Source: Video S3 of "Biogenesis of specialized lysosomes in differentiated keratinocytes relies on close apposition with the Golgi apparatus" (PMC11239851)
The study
The authors culture human neonatal primary skin keratinocytes, either kept proliferating or made to differentiate by adding 2 mM calcium for 48-60 h, and compare the Golgi apparatus and lysosomes in the two states by live and fixed microscopy.

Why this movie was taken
It shows a proliferative (undifferentiated) keratinocyte, labelled "control keratinocyte" in the frames, as the comparison for a matching movie of differentiated cells. The cell expresses two introduced fusion proteins: GRASP65-GFP (green), a peripheral Golgi membrane protein that helps link Golgi stacks and can also give a diffuse cytoplasmic signal, and LAMP1-RFP (red), a membrane protein of late endosomes and lysosomes. There is a single panel with both colours merged. The printed clock runs from 0 to 264 s over 20 frames (about 14 s apart if evenly spaced). Scale bar 10 µm. The paper says most of its live imaging used a confocal microscope with Airyscan; the microscope for this movie is not stated.

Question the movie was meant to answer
In a proliferative keratinocyte, how are the GRASP65 and LAMP1 signals arranged in the cell and relative to each other, what shapes do they take, and does this change over time?

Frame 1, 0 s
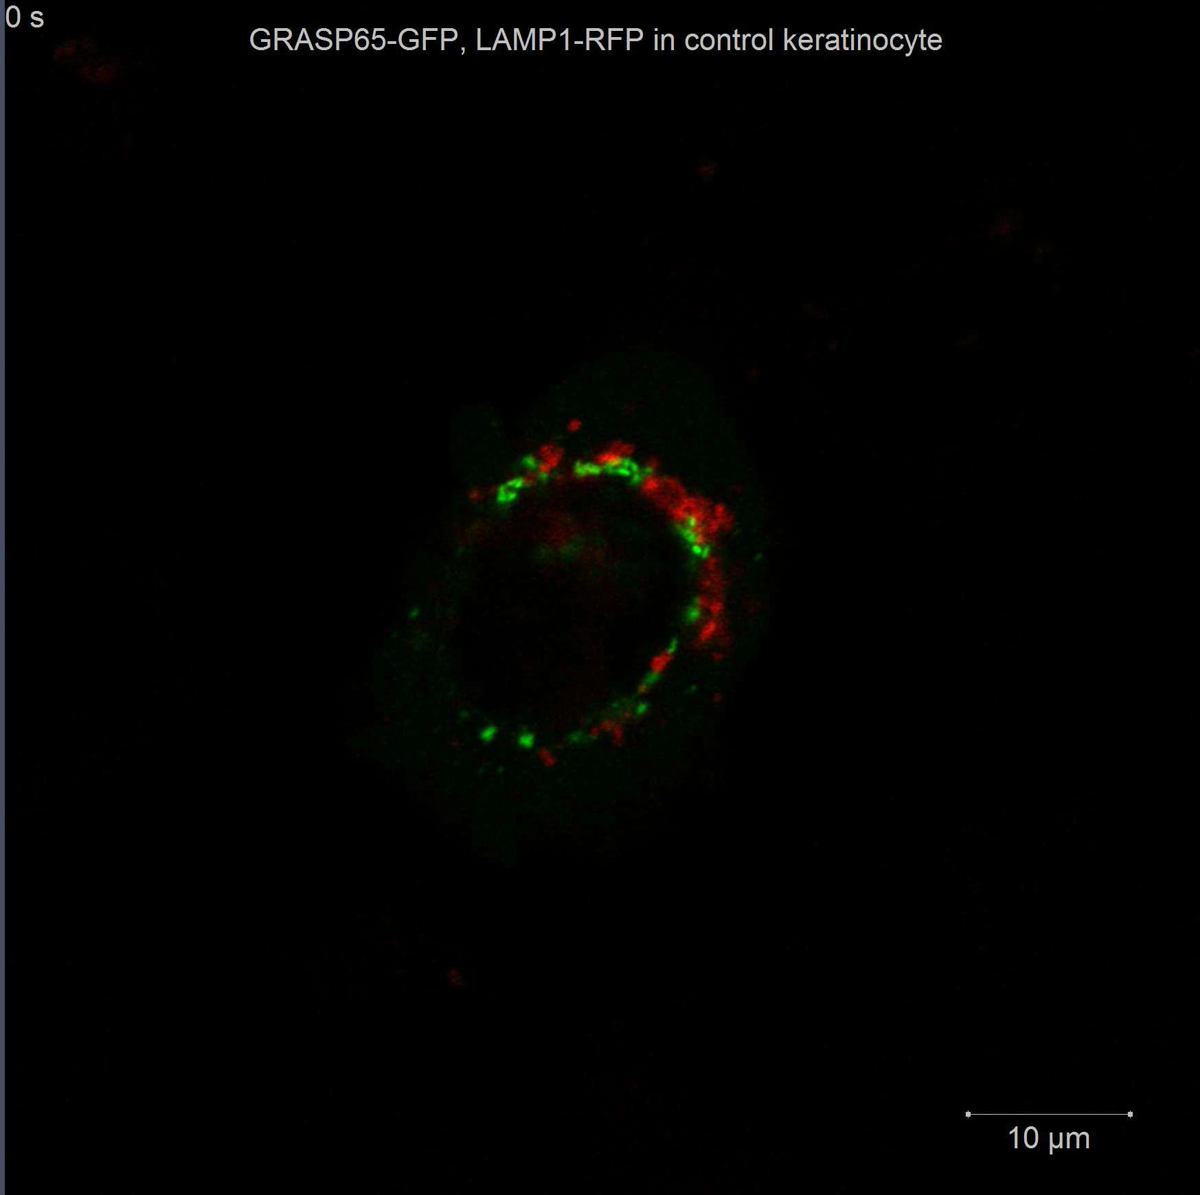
This proliferative keratinocyte keeps its Golgi and its lysosomes packed together around the nucleus, as neighbouring but largely separate compartments. GRASP65 sits on the cytoplasmic face of Golgi cisternae, where it helps link stacks into a ribbon. LAMP1 marks the late endosomes and lysosomes, which receive newly made enzymes and membrane proteins from the Golgi. In many animal cells, microtubules and dynein gather both organelles near the centrosome. The movie asks how the two are arranged before calcium-induced differentiation, and whether that arrangement holds over minutes.

Here the Golgi follows the edge of the unlabelled oval nucleus (about 15 µm across) as short, curved ribbon pieces, some looped, with separate spots along part of the rim. The pieces probably belong to one ribbon that winds in and out of this optical section, though truly separate stacks would look the same. LAMP1 organelles crowd into irregular clumps, mostly just outside the Golgi pieces or in the gaps between them; the two signals abut but overlap little. Both are sparse along one flank of the nucleus, so the system is polarized. Faint diffuse GRASP65 fills the cytoplasm, probably a non-Golgi pool, and weak blurred signal over the nucleus probably comes from organelles above or below it.

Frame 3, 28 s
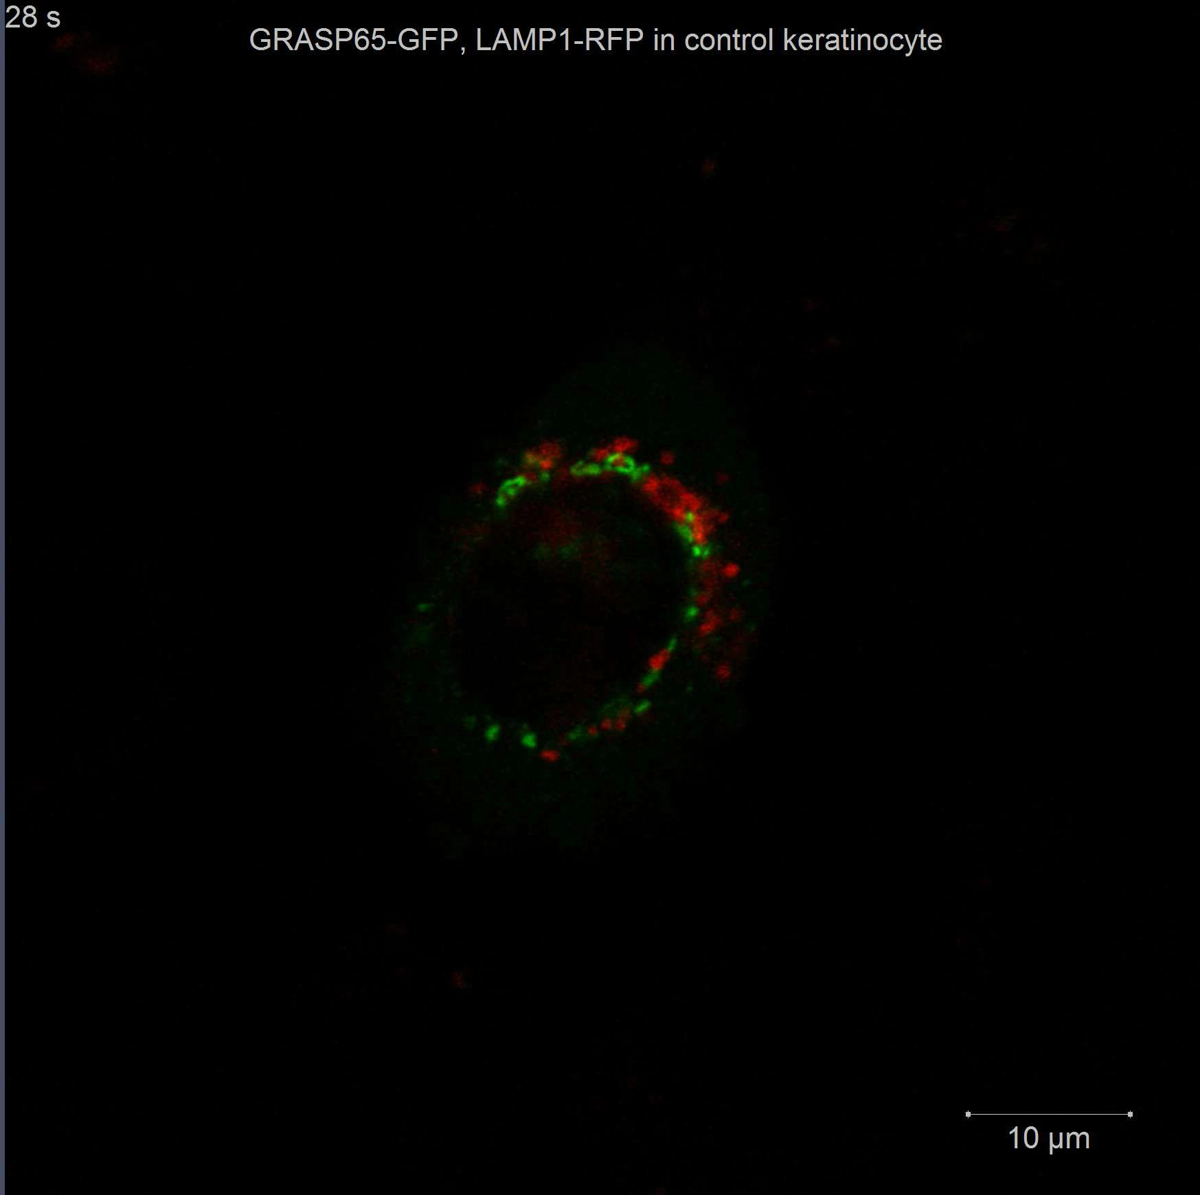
The lysosomal compartment is rearranging within tens of seconds while the Golgi beside it largely holds its place. Along the flank of the nucleus where LAMP1 was densest, the lower part of the nearly continuous clump has loosened into separate puncta, some lying 1-2 µm farther out in the cytoplasm. A lone LAMP1 organelle beyond the Golgi at the top of the nucleus shifted almost 2 µm by 14 s and has now gone from view. Short kinesin- and dynein-driven runs along microtubules, between pauses, would explain this. Individual organelles cannot be followed reliably at 14 s intervals, however, and some may simply have left the optical section.

The large clump above has not loosened, and part of it now reads clearly as a LAMP1 ring around a dim centre, already faintly visible at 0 s. LAMP1 lies in the limiting membrane, so this may be one enlarged late endosome or lysosome, or smaller organelles packed around a gap.

The GRASP65 pieces stay against the nucleus and flex only slightly, with the looped piece at the top now a clearer ring, as expected if linked stacks are held in place. Lysosomes therefore move without carrying the Golgi along. The cell edge beyond the sparse flank has drawn in by about 1 µm, while the edge beyond the rich flank has not, so bleaching alone does not explain it; a focus shift might.

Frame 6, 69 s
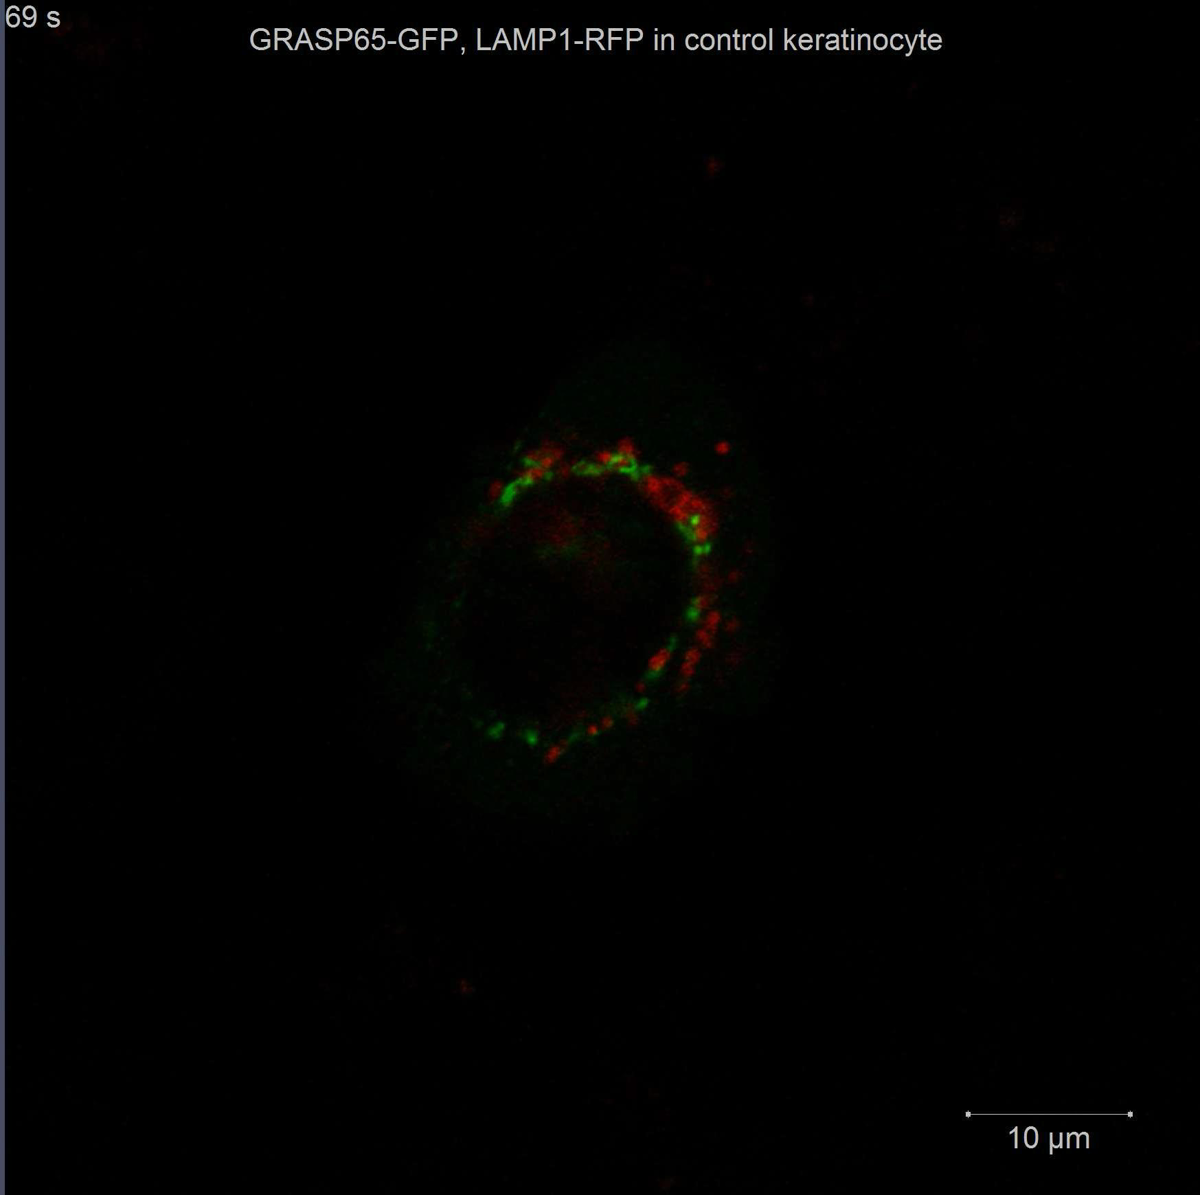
The lysosomes keep reshuffling locally without dispersing. Along the lower part of the LAMP1-rich flank, scattered puncta lying outside the Golgi have given way to a row about 5 µm long, running beside the Golgi pieces. The loosening at 28 s was therefore not the start of steady outward spread. Back-and-forth motor-driven movement along a shared microtubule bundle could line organelles up this way, but the tracks are unlabelled and a change in which organelles are in focus remains possible. A bright LAMP1 punctum now sits apart near the top of this flank; fainter puncta appeared near there earlier, so it may have come back into focus rather than just left the clump.

The larger LAMP1 clump above the row persists, probably as organelles tethered or pausing together. The Golgi pieces stay against the nucleus while their loops become less open, consistent with flexing cisternae or slight tilting through the optical section. Contact with LAMP1 remains close, without the two signals merging.

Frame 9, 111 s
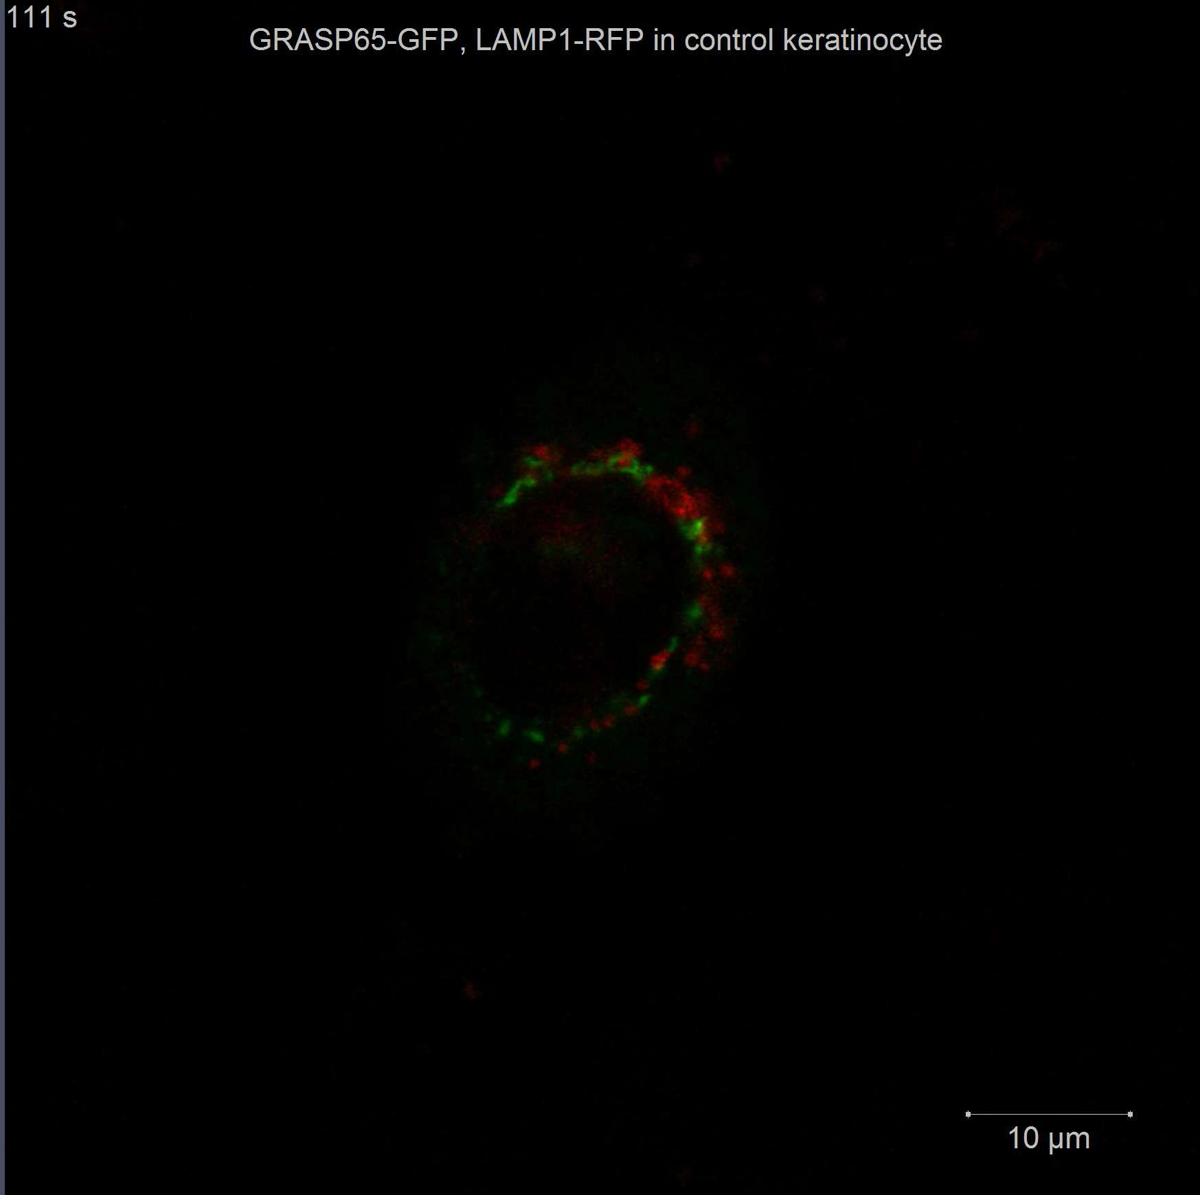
Single lysosomes are making short moves and then stopping, while the Golgi pieces keep their order along a nuclear rim that is itself slowly changing shape. At the bottom of the nucleus, an elongated LAMP1 body resolves into two puncta that separate to about 2 µm and then hold, one of them now farther from the nucleus. This could be two touching organelles pulled apart by motors or one organelle dividing; this sampling cannot tell which. The lone punctum near the top of the rich flank shifts about 2 µm, then stays in place but dims, probably leaving focus.

The row along the lower flank broke up early in the interval into a loose cluster, so it was a passing arrangement, weakening the case for a shared microtubule track. The large LAMP1 clump, with its ring, persists. The GRASP65 spots at the bottom of the nucleus nearest the sparse flank have crept about 0.6-1 µm inward since the start, and the cell edge beyond them has drawn in by about 2 µm, while pieces on the rich flank have hardly moved. The cell is probably retracting on that side and the nucleus rounding with it, although a slow focus change could shrink the outline too. Two GRASP65 spots beside the clump now form a compact wedge, consistent with flexing or tilting, and slight overlap there probably reflects close packing rather than mixed membranes.

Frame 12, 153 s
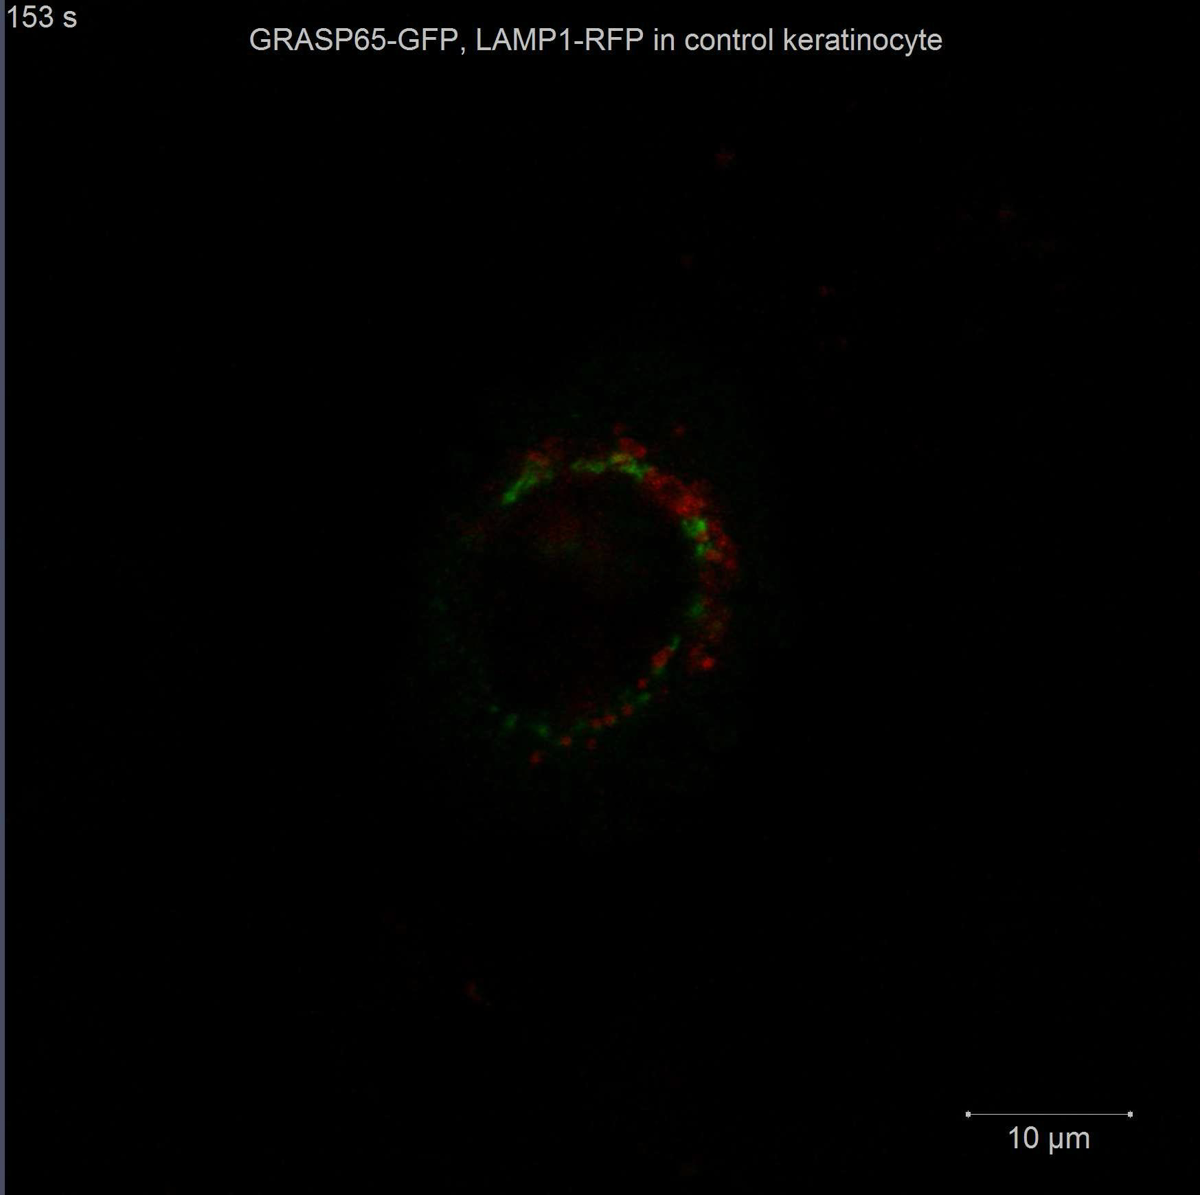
The lysosomes now show two behaviours: those on the LAMP1-rich flank keep exchanging neighbours, while those beaded between Golgi pieces along the lower nuclear rim move little and mainly with the rim. On the rich flank, puncta beside and below the Golgi wedge shift at each time point. By 153 s LAMP1 forms an almost continuous band outside it, linking the large clump to the lower cluster. Much of this filling-in comes in the last 14 s, fast enough for motor-driven runs, though organelles entering focus could contribute.

By contrast, the elongated LAMP1 body against a thin GRASP65 strip keeps its place, and the small puncta along the bottom shift by less than about 1 µm, in the same inward direction as the Golgi spots beside them. They may be tethered to neighbouring membranes, or simply detached from motors and carried along as the rim moves; contact alone does not show exchange with the Golgi. One punctum outside this row brightens at 125 s and has closed on the row by 153 s.

The GRASP65 wedge opens into spots and closes up again without leaving its site, supporting local flexing or tilting. Near the lone LAMP1 punctum, a bright one appears at 125 s about 1.6 µm away, nearer the top Golgi piece, and a dim one is back at the old place at 139 s. That is either a short run out and back or two organelles passing through focus.

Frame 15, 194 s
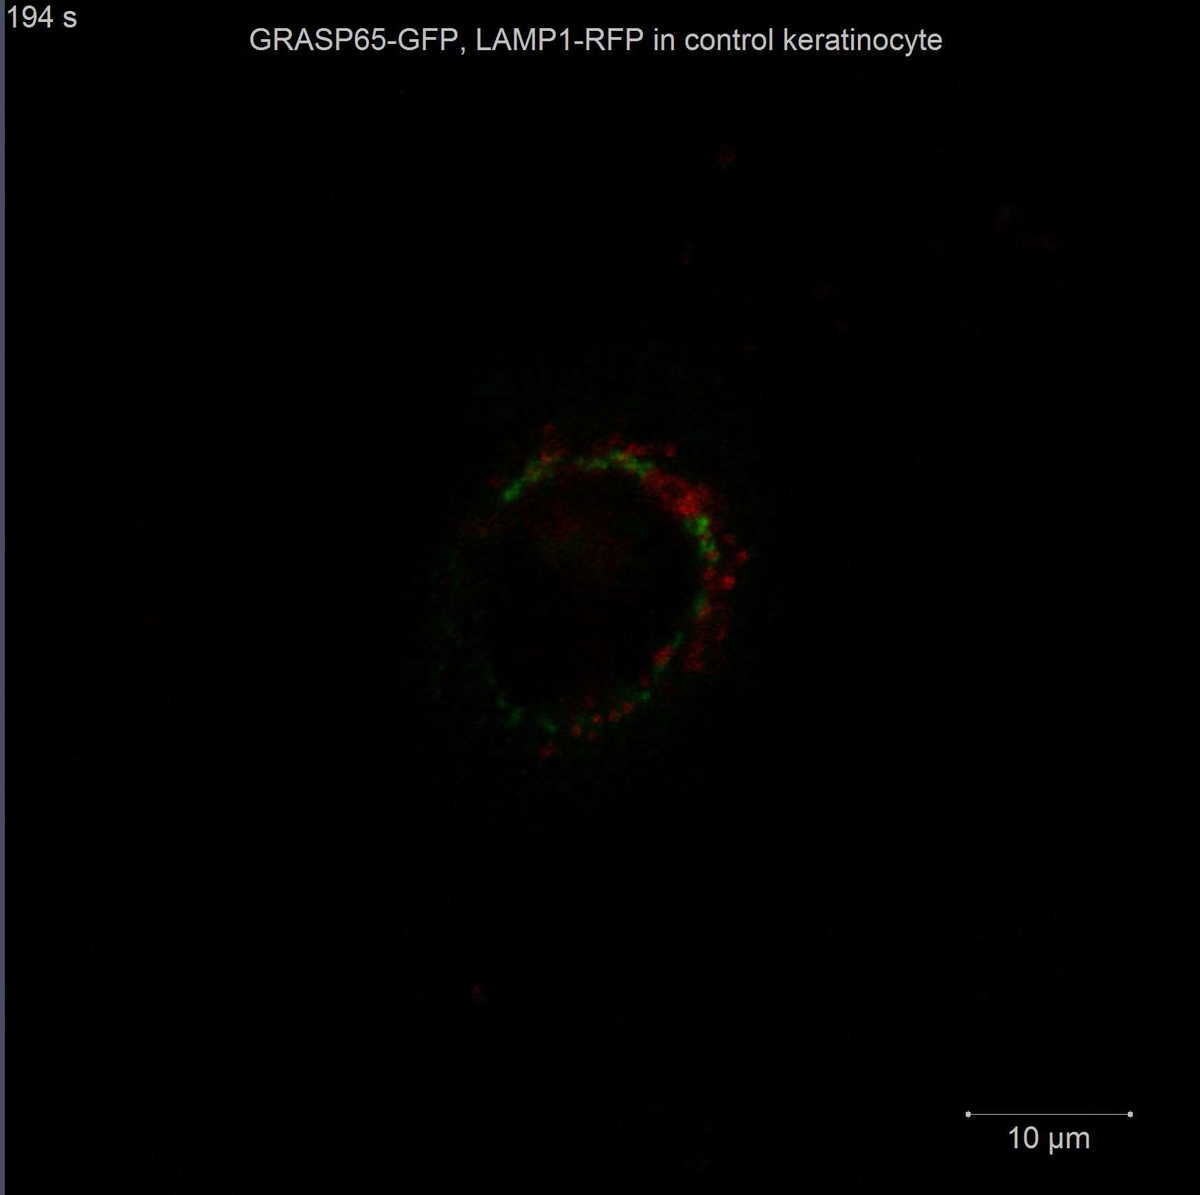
The lysosomes on the LAMP1-rich flank have come apart again without leaving the perinuclear zone, so the band seen at 153 s was another temporary grouping. The part beside the Golgi wedge loosens step by step into separate puncta, the outermost still within about 2 µm of the GRASP65 signal. Brief motor-driven moves with pauses probably explain this, and focus changes may contribute. Beyond the top Golgi piece, a lone punctum advances about 1.6 µm along the nucleus from 153 to 180 s and is gone by 194 s. The large clump persists with its ring, though its outer side bulges with bright LAMP1 at 166-180 s and then shrinks back, as expected if its edge loses and gains organelles while its core stays together.

The Golgi wedge becomes a slender chain running along the nuclear rim, but stays at its site, consistent with flexing or tilting of linked stacks rather than fragmentation. Along the lower rim, LAMP1 beads and GRASP65 spots keep their order and move inward together. The spots nearest the sparse flank are now nearly 2 µm from where they began, while rich-flank pieces have moved only about half a micrometre, and outward. The perinuclear ring is therefore becoming rounder. This shared motion is best explained by the nucleus changing shape and carrying its neighbours, so it is weak evidence for a direct lysosome-Golgi tether; a focus change remains possible.

